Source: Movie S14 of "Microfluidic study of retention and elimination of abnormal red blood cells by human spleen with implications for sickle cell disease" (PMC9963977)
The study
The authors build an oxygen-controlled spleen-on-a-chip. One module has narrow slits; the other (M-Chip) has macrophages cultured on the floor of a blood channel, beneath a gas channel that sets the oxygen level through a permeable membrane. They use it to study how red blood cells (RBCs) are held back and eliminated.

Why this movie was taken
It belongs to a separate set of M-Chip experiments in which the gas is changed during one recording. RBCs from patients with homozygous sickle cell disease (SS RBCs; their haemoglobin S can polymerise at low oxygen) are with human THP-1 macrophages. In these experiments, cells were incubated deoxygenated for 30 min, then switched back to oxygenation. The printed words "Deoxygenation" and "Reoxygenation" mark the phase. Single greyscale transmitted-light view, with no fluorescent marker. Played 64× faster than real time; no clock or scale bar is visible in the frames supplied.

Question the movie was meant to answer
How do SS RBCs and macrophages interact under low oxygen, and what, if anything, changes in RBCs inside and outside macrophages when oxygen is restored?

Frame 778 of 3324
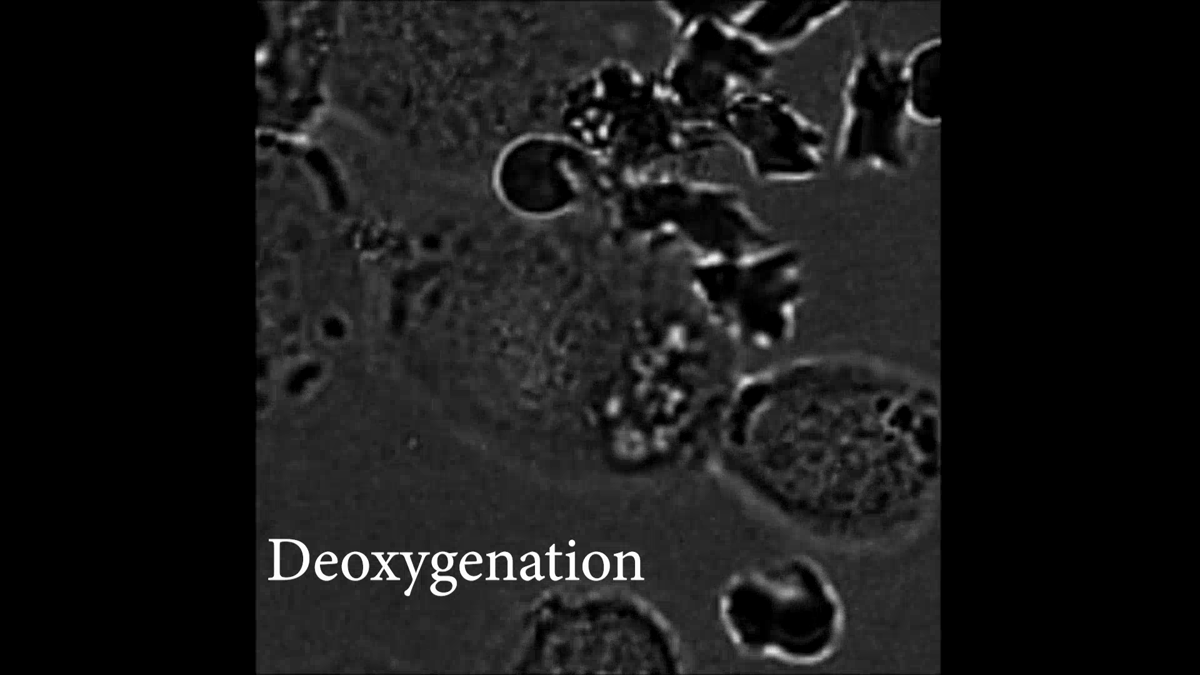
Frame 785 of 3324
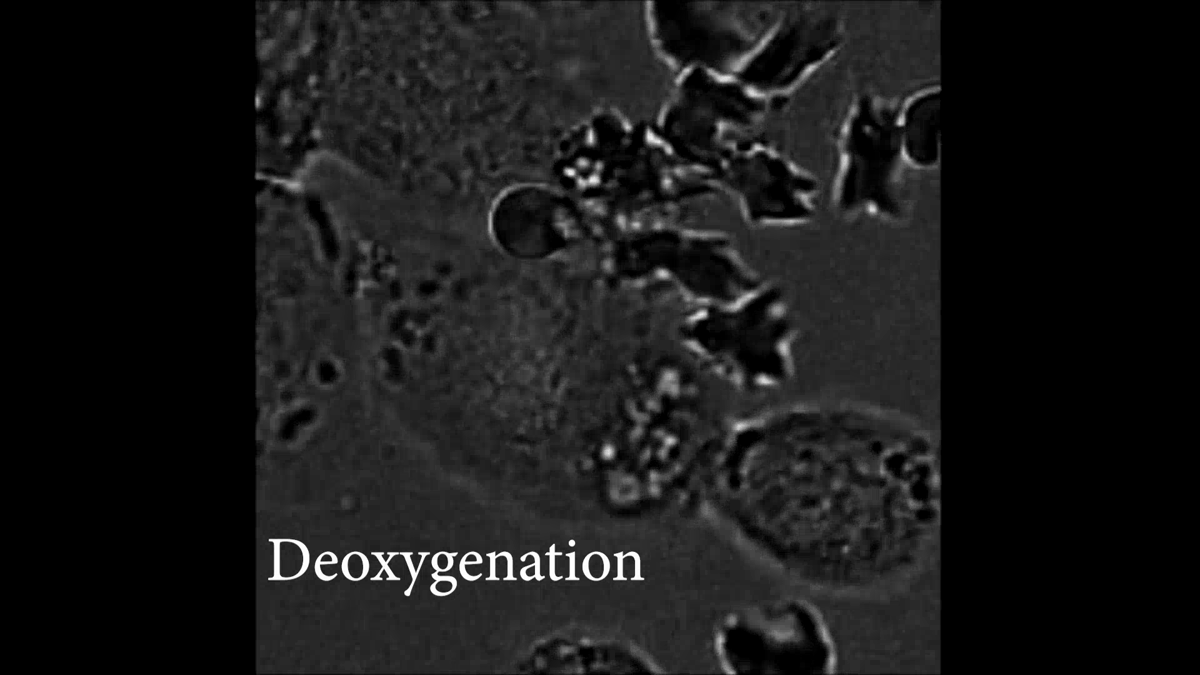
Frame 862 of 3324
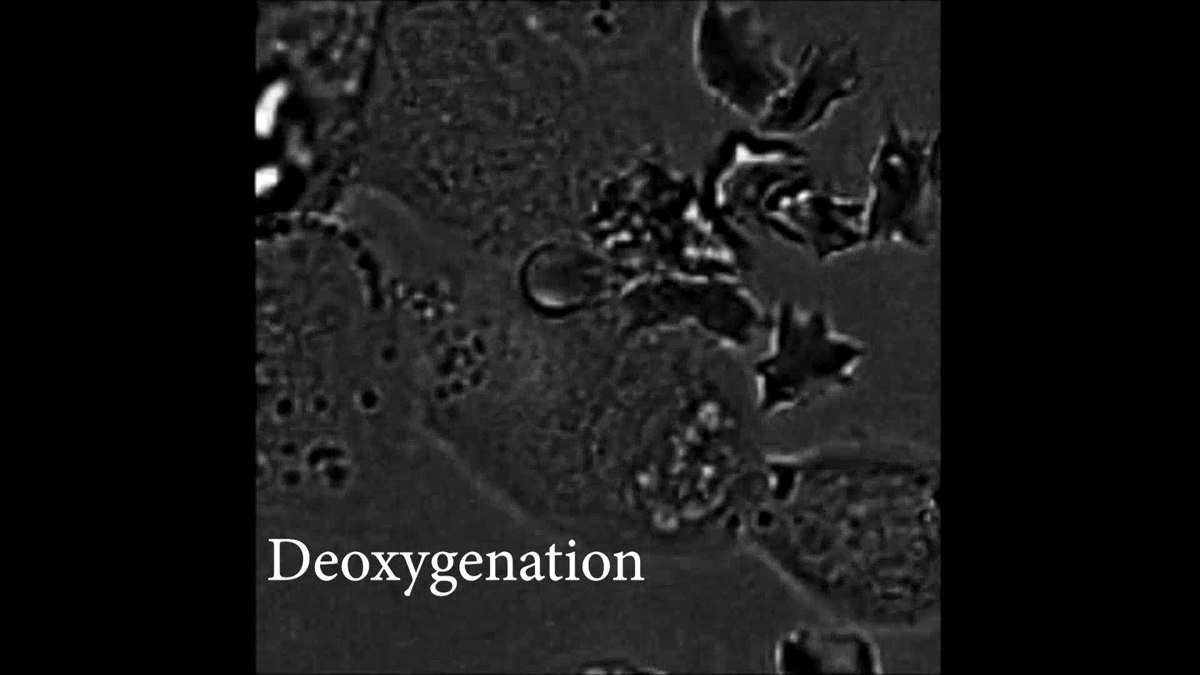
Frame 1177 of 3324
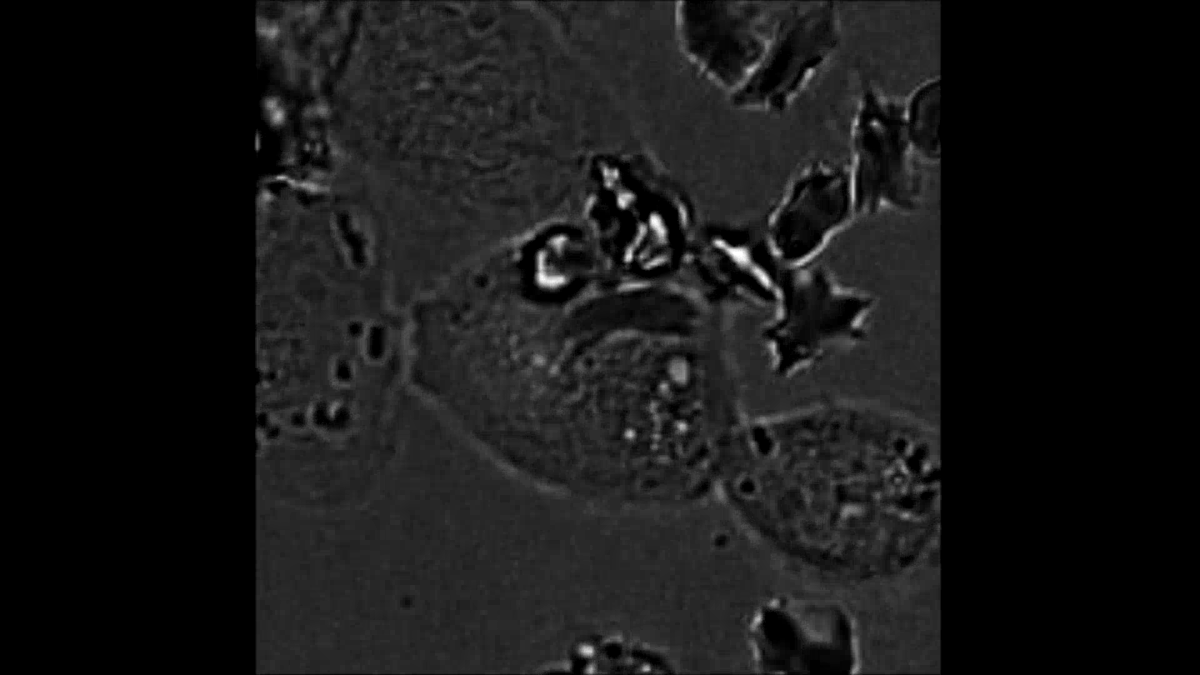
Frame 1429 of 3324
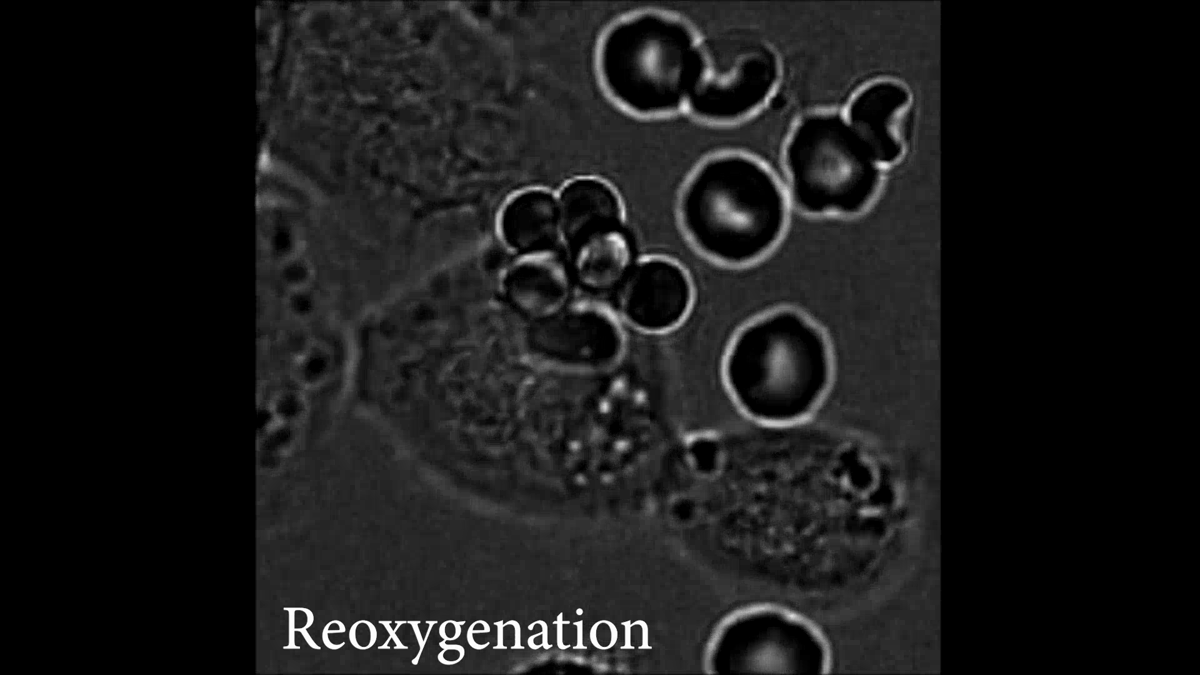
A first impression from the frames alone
Macrophage-associated red cells turn compact one after another while still deoxygenated, and these become the small round cells. Seen: the ridge cell takes on a thick dark, bright-cored look by about 854, the once-smooth cell by about 1043 and the granular mass by about 1138. All this precedes the reoxygenation label. At 1328-1423 the same places hold small round cells, while the star-shaped, jagged and notched cells become full-width discs. Inference: the compact state may arise during macrophage contact at low oxygen, through membrane removal, dehydration or rounding, with oxygen only revealing it. The ridge cell also touches the star-shaped cell, which still recovers full width. The cells could instead have started small and dense, or been lifted out of the focal plane. Sickling alone does not predict this order.

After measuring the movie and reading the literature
Macrophage-held sickle cells end as small spheres
In one movie, five round bodies held at a macrophage end up smaller than the three free red cells measured beside them when oxygen returns, but only one of the three starting objects was seen to shrink beforehand, and the 'compact look' used to time the change comes and goes with focus and height.

The decisive tests cannot be run on this movie: it has no z-stack, membrane label or volume, and no macrophage-free control.

A macrophage holds one smooth red cell and several sickled ones at low oxygen. The first reader proposed that three held objects compacted one after another before oxygen returned, judged by a dark halo and bright core.

The end point is there. At frames 1423-1471 all five held bodies are smaller than the three free discs measured (96-102 px); three bodies fit cleanly at 62-71 px. Not every free cell is a full disc, however: at least two stay folded or notched. Low oxygen lasted until about frame 1255, when free star-shaped cells relax.

The sequence is not supported. The look reverses in two of three objects. The mass is bright-cored at 655-757 and granular again by 799. The smooth cell has the look at 727-733, when other cells also lose contrast because focus moved, and loses it at 739. Bound bodies of similar size show opposite contrast in the paper's Fig. 5A. So the look mainly reports height, tilt or thickness. The ridge cell is still a spindle at 1261 and rounds only after oxygen returns.

One of one smooth cell did narrow at low oxygen, earlier than stated: 93-94 px to frame 601, 87 at 661, 74-75 at 757-799, while folding. That resembles the paper's step in which a cell is pricked and bursts into a spherocyte; Movie S10 shows it measured, 172 to 113 px, and the blue arrow in Fig. 5A marks this cell. Against a complete early burst, it stayed at 73-75 px until 997. It may have rounded further afterwards, as the first reader saw; the persistent halo from 997 to 1255 is not explained by global focus, and sizes there cannot be trusted.

What is left is narrow. The ridge cell and mass were sickled and still outside, yet became small spheres. The paper says most sickled cells skip bursting and measures spherocytes only inside macrophages, although these bodies are visible in its figure. Hidden membrane loss is one explanation, but it was seen in neither object. Cells that began small or dense, or a mass that broke up, remain live. The only other reoxygenation movie opened, S15, goes against it: an outside star cell beside the macrophage becomes a near-full round cell. I rate this a new case of a known kind, with low to modest interest.

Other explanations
Probabilities for the ridge cell and mass, causes may coexist. Pre-existing small or dense cells (about 35%): for, their starting sizes and number are unknown and SS blood holds dense cells; against, the smooth neighbour began at 93-95 px. Fragmentation of one or two cells into about three bodies (about 20%): for, one mass gives about three bodies, and S15 shows fragmentation, inside a macrophage; against, each is not far from whole-cell size. Partial engulfment holding cells round (about 15%): fits the location; no membrane marker. Dehydration at low oxygen alone (about 10%): against, the 3 free cells measured are full discs in the same gas. Focus alone explaining final size (below 5%): the difference persists with bright rims on both at 1423-1471. Oxygen leak before the label (below 5%): free cells stay sickled until about 1255.

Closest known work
Nearest is the source, PMC9963977 (opened): bursting into spherocytes before engulfment, and small spherocytes after reoxygenation inside macrophages. Left as new: only that sickled cells still outside, in one movie, unsickled into small spheres; the cause is untested. PMC10752522 (opened by keyword): sickle cell-macrophage adhesion under hypoxia; returned passages do not treat rounding. PMC13696960 (opened by keyword): macrophage clearance model; no match for spherocyte, burst, pinch or trogocytosis. PMC12716991 (opened by keyword): target tension and trogocytosis; red cells matched only in references. PMC1552078 (not opened, search extract only): spherocytes and pitting in malaria. Macrophage-made spherocytes in immune haemolysis are textbook knowledge, not checked here.

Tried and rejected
Automatic star tracking with neighbour boxes slipped at stage moves; replaced by hand-placed positions. Fits at 733 and 1045-1255 not used as sizes; four of 13 bound fits at 1423-1471 set aside as poor (65.5, 66.8, 53.3, 60.6 px), all also smaller than the free discs. S10 served as positive control for measured shrinkage. Four literature searches found no report of still-external sickled cells becoming small spheres; this is a limited search. Not run: tracing the ridge cell to its starting size, and measuring all free cells; no calls remain.

